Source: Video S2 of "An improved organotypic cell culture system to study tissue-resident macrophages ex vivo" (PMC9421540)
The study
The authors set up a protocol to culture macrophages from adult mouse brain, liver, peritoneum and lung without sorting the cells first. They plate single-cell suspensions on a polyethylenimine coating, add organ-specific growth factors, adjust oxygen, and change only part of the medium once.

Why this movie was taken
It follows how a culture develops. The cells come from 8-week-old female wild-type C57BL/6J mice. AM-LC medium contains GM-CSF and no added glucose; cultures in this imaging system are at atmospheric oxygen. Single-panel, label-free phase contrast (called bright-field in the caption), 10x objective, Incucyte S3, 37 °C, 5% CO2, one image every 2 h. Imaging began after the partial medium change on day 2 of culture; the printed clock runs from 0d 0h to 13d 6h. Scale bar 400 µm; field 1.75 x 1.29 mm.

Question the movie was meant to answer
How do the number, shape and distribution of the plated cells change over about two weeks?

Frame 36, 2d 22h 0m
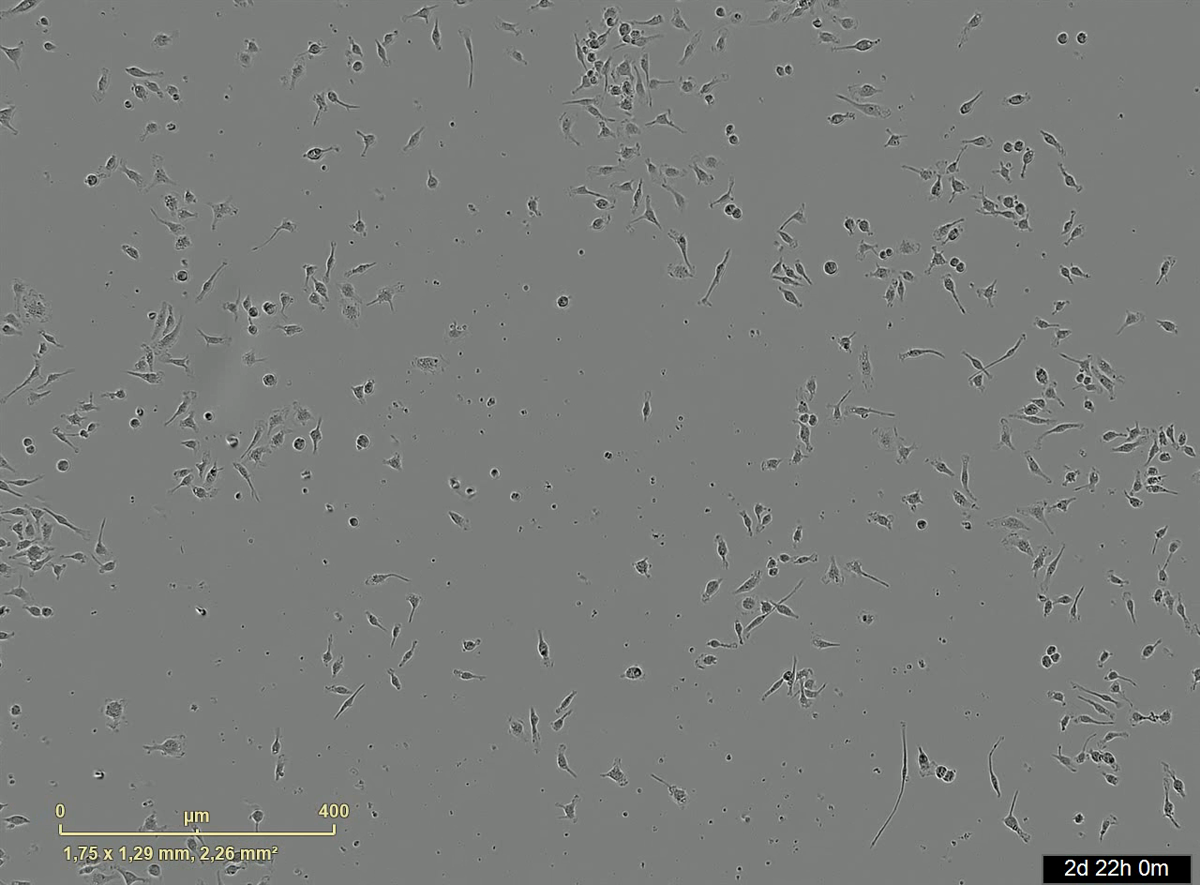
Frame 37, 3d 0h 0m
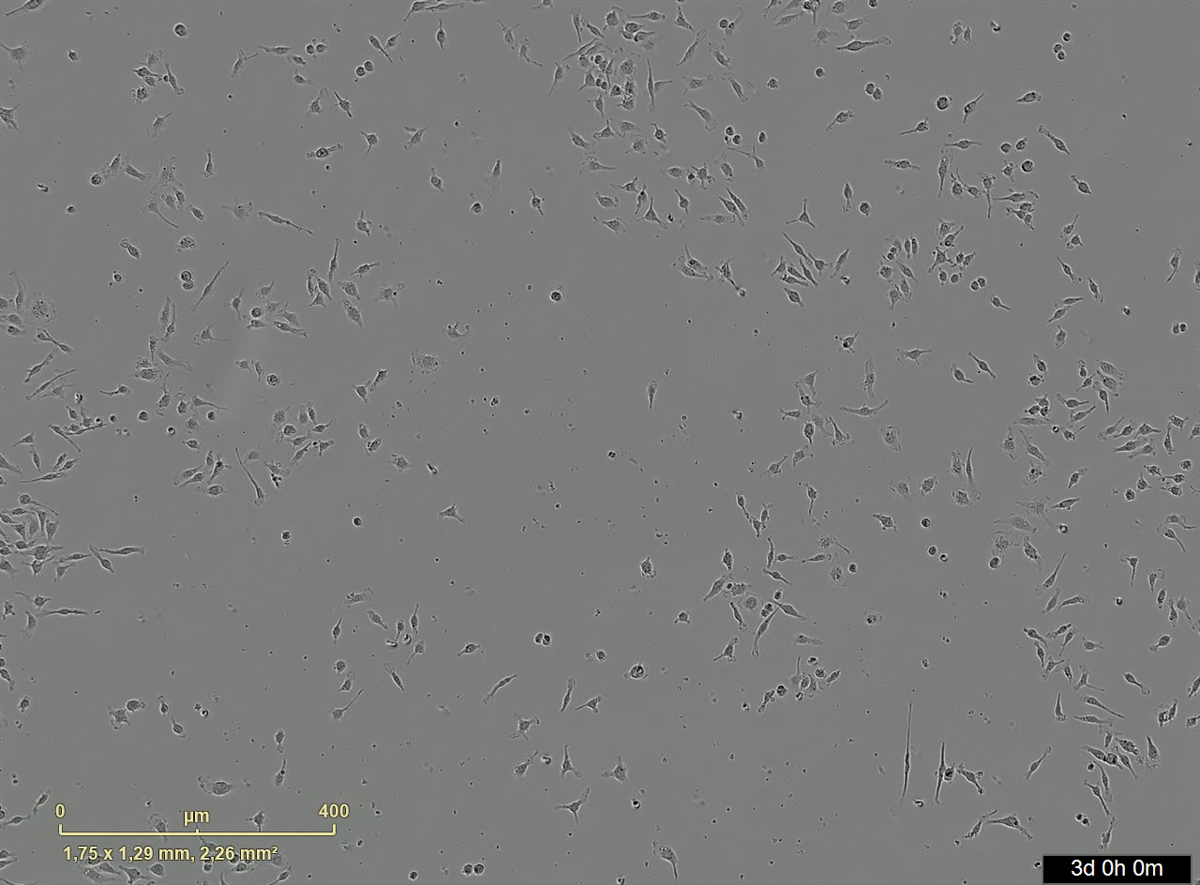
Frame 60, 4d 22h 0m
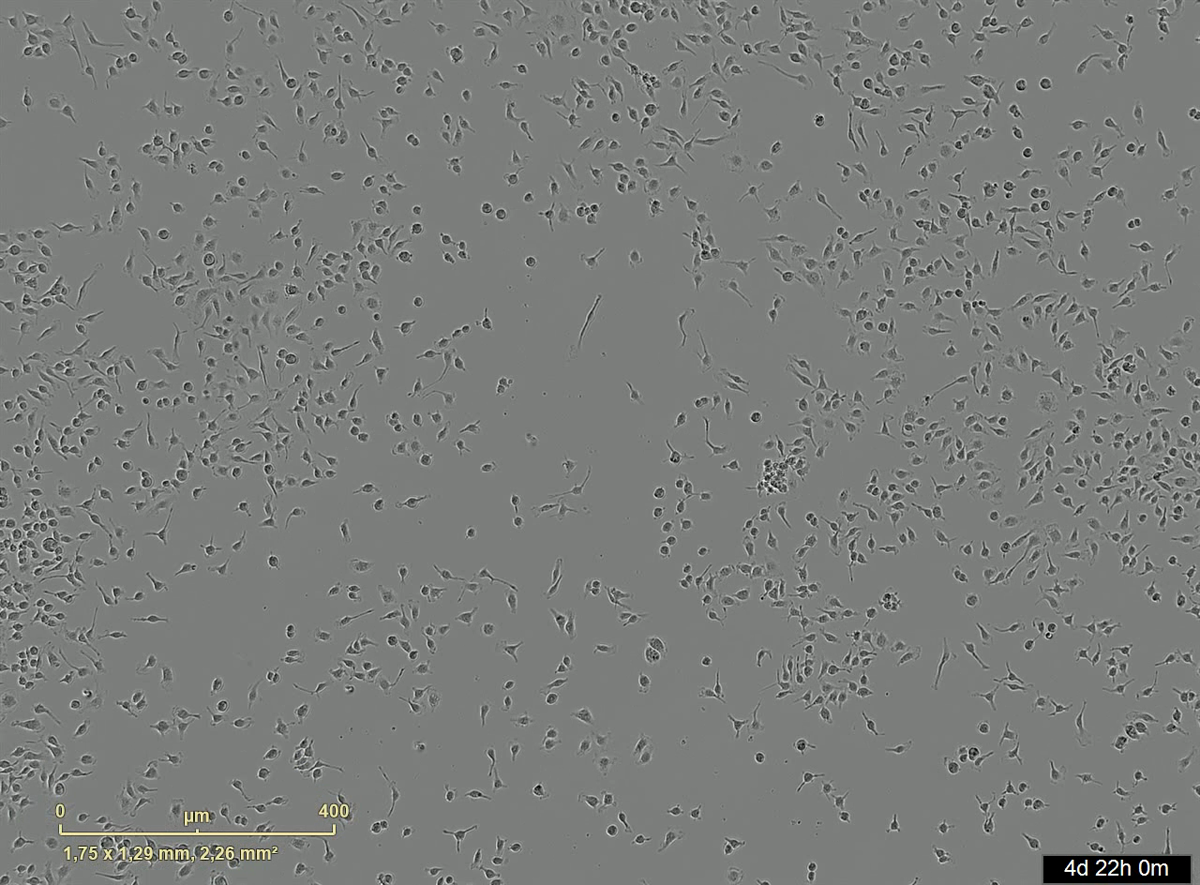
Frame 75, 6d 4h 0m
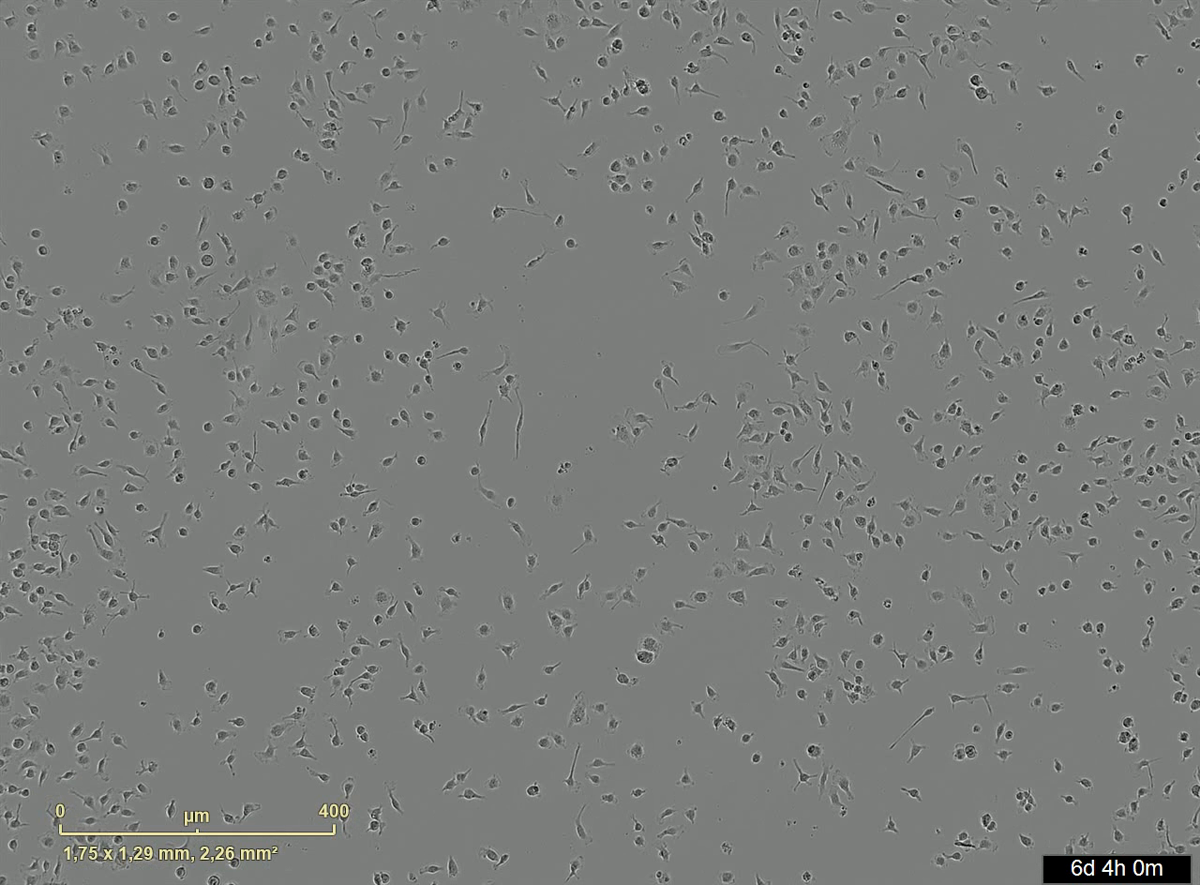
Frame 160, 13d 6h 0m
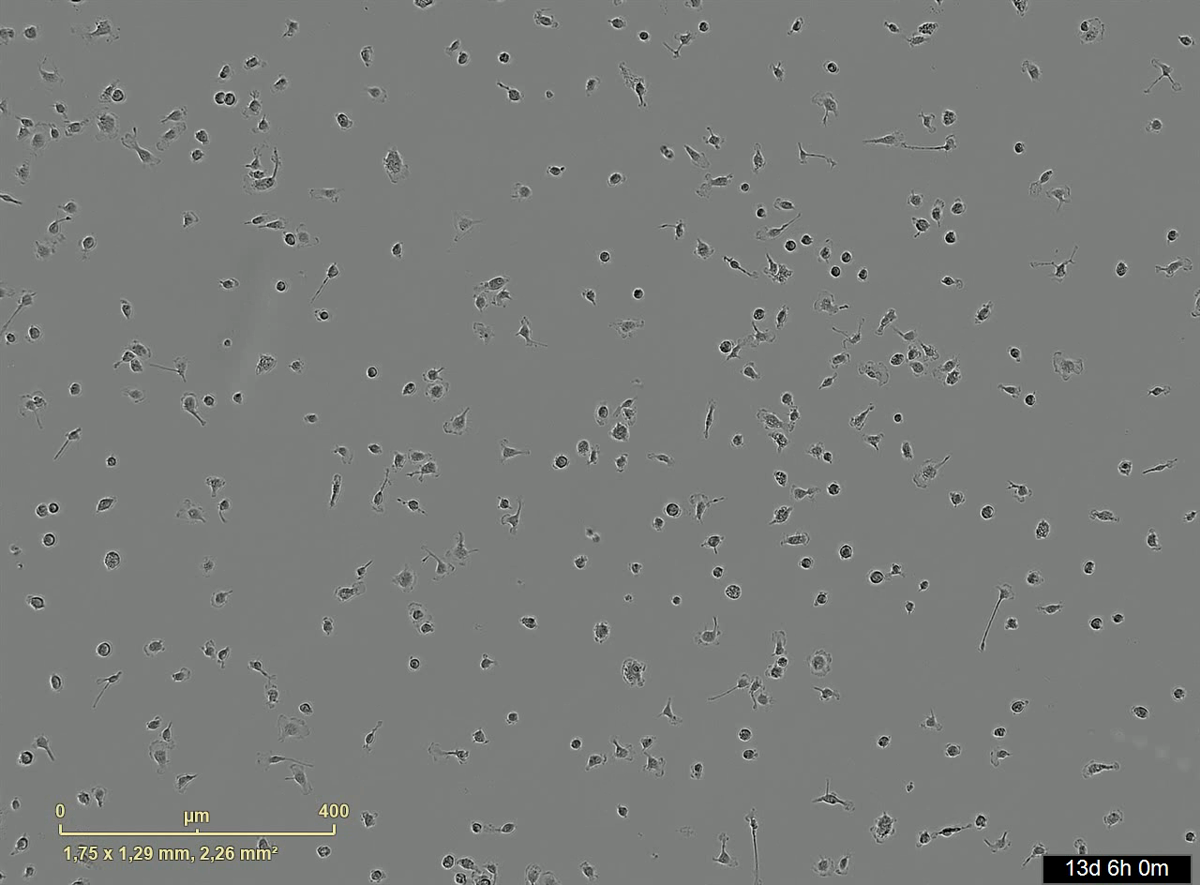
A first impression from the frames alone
Die-back is density-dependent: crowded areas lose most cells while the sparse centre is largely spared, with bare substrate everywhere. From the notes, dense regions thin by about 30% by 6d 4h while the centre hardly changes, and over the next week the foci lose most cells while the centre loses about a quarter. The contact sheet agrees: the patchy pattern at 4d 22h becomes nearly even by 13d 6h. Macrophages are known to consume M-CSF through receptor-mediated uptake. Inference: well-wide depletion alone should affect all areas similarly, so the pattern points to local competition, contact- or debris-driven toxicity, a hardier cell subset in the centre, or migration refilling the centre.

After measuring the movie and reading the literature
Crowded macrophage patches thin partly because cells wander
In one field of an unfed macrophage culture, crowded patches lose a larger share of their cells than sparse ones, but much of this can come from cells wandering into the gaps, and per-cell loss rises at most weakly with crowding in the early decline.

First, what is missing. There is one field of one BMDM film, deaths were not scored one by one, and the result leans on cell speed, which is poorly fixed in the key window.

The film is almost certainly the bone marrow macrophage comparison (Video S1): the other file shows the debris and late clusters described for lung cultures.

The regional pattern is real. The count peaks at 1,463 on clock day 5 and falls to 344. Of 24 tiles, the sparsest six keep 88%, the middle twelve 76% and the densest six 70% at 6d 4h, and 44%, 25% and 19% at 13d 6h. The two central tiles hold near 40 cells to almost day 11, then fall to 25. They are spared for a time, not throughout.

Whether crowding kills is another matter, since retention by place mixes death with movement. Over 16 h about 40% of these macrophages stay within 17 um while others travel beyond 100 um. Simulated from the real starting positions with that motility and density-blind death, the dense/sparse ratio at 6d 4h is 0.79, as observed; loss proportional to density gives 0.65 and was too strong in 40 of 40 runs. Linking cells between frames gives net losses of 0.23, 0.31, 0.29 and 0.33 per day from sparsest to densest quartile. The dense-sparse difference, 0.041, is ordinary for density-blind death (7 of 20 simulations at or below) and outside proportional loss (0 of 20).

Several results go the other way. If motile cells are half as fast, density-blind loss falls short in 20 of 20 runs, and isolated-cell linking does give slower values. At 7d 14h sparse tiles keep 1.44 times the mean against 1.23 predicted, none of 40 runs reaching it, and PDE fits at measured speeds favour some density dependence. A weak crowding penalty or extra division in the gaps is therefore quite possible.

So proportional, density-driven die-back is unlikely for the early decline, migration is a large part, and a weak density term is open. The first reader listed migration as one option. The reader's inference that uniform depletion would leave no pattern does not hold when cells wander.

Cause is untested. Running out of growth factor after a single 2/5 medium change fits published BMDM behaviour. The paper reports confluence at seven days, and Fig 1C lets the later thinning be seen but not counted. Nothing here goes beyond known behaviour except the separation of loss from movement in this one field.

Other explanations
1. Loss proportional to local density (local competition, contact or debris toxicity). For: retention gradient in 24 tiles; fits late ratios. Against: too strong at 6d 4h in 40 of 40 simulations; linked difference at or below observed in only 0 of 20 (D=400) and 1 of 20 (D=200). About 10% as the main cause throughout.

2. Weak density dependence (exponent about 0.5 or less) on top of migration. For: retained sparse surplus at 7d 14h; required if motility is nearer D=200; linked loss is lowest in the sparsest quartile at all three gates (0.19-0.23 against 0.31-0.33 in the densest). Against: exponent 0.5 at D=400 is too strong in the early window (1 of 20 at or below observed), and loss by fifth is flat at 78-96, a window with little power. About 45% that such a term is real; it overlaps the best explanation.

3. More division in sparse areas. For: before the peak, tile growth rho about -0.4 and linked growth 0.66 per day in the sparsest fifth against 0.50 in the densest, within about one error. Net counts cannot separate births from deaths. About 15%.

4. Hardier cells in the centre. No marker, untested. About 5%.

5. Counting error, focus or regression to the mean. Missing crowded cells at the peak would hide the effect; starting tile CV 0.38 against Poisson 0.13. Under 5%.

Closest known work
Nearest: PMC9371703 (opened): growth factor influences BMDM proliferation about five times more than cell density does. Same: shared factor over crowding. Differs: EdU at set plating densities, not loss across one field.
PMC8037162 (opened): BMDMs without added M-CSF after day 7 have raised early apoptosis at days 14 and 21. Differs: deliberate withdrawal, no spatial analysis.
PMC12159446 (opened): bone-marrow macrophage lines show apoptosis from 12 h after M-CSF depletion. Differs: lines, bulk assays.
PMC3750618 (opened): plating density alters BMDM phenotype; short M-CSF supply suggested. Differs: no die-back.
PMC7018708 (opened for selected words; abstract): density history affects macrophage activation, not death.
Left as new: only the within-field separation of loss from migration in one unfed BMDM film. Searches 18-20, 23, 24, 31 and 36 gave no match.

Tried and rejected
First detector merged crowded cells. First pair-count motility was biased by clustering, replaced with a same-frame reference. A one-population diffusion fit favoured density-proportional loss; simulated mixed motility with density-blind death gave a similar preference, though with D=1000, faster than measured, so this only shows the fit is not proof. Two-population fits that match without density dependence need D about 4,000, well above measured. The linked-loss test was calibrated on simulated data: it separates exponents 0 and 1 at 62-78 but hardly at 78-96. At 62-90 the observed dense-sparse difference was 0.070, 0.056, 0.017 with gates of 40, 60, 90 px, not calibrated. Deaths were seen (an isolated cell fragmenting at about frame 68) but not scored; no annexin or mixing test is possible here.

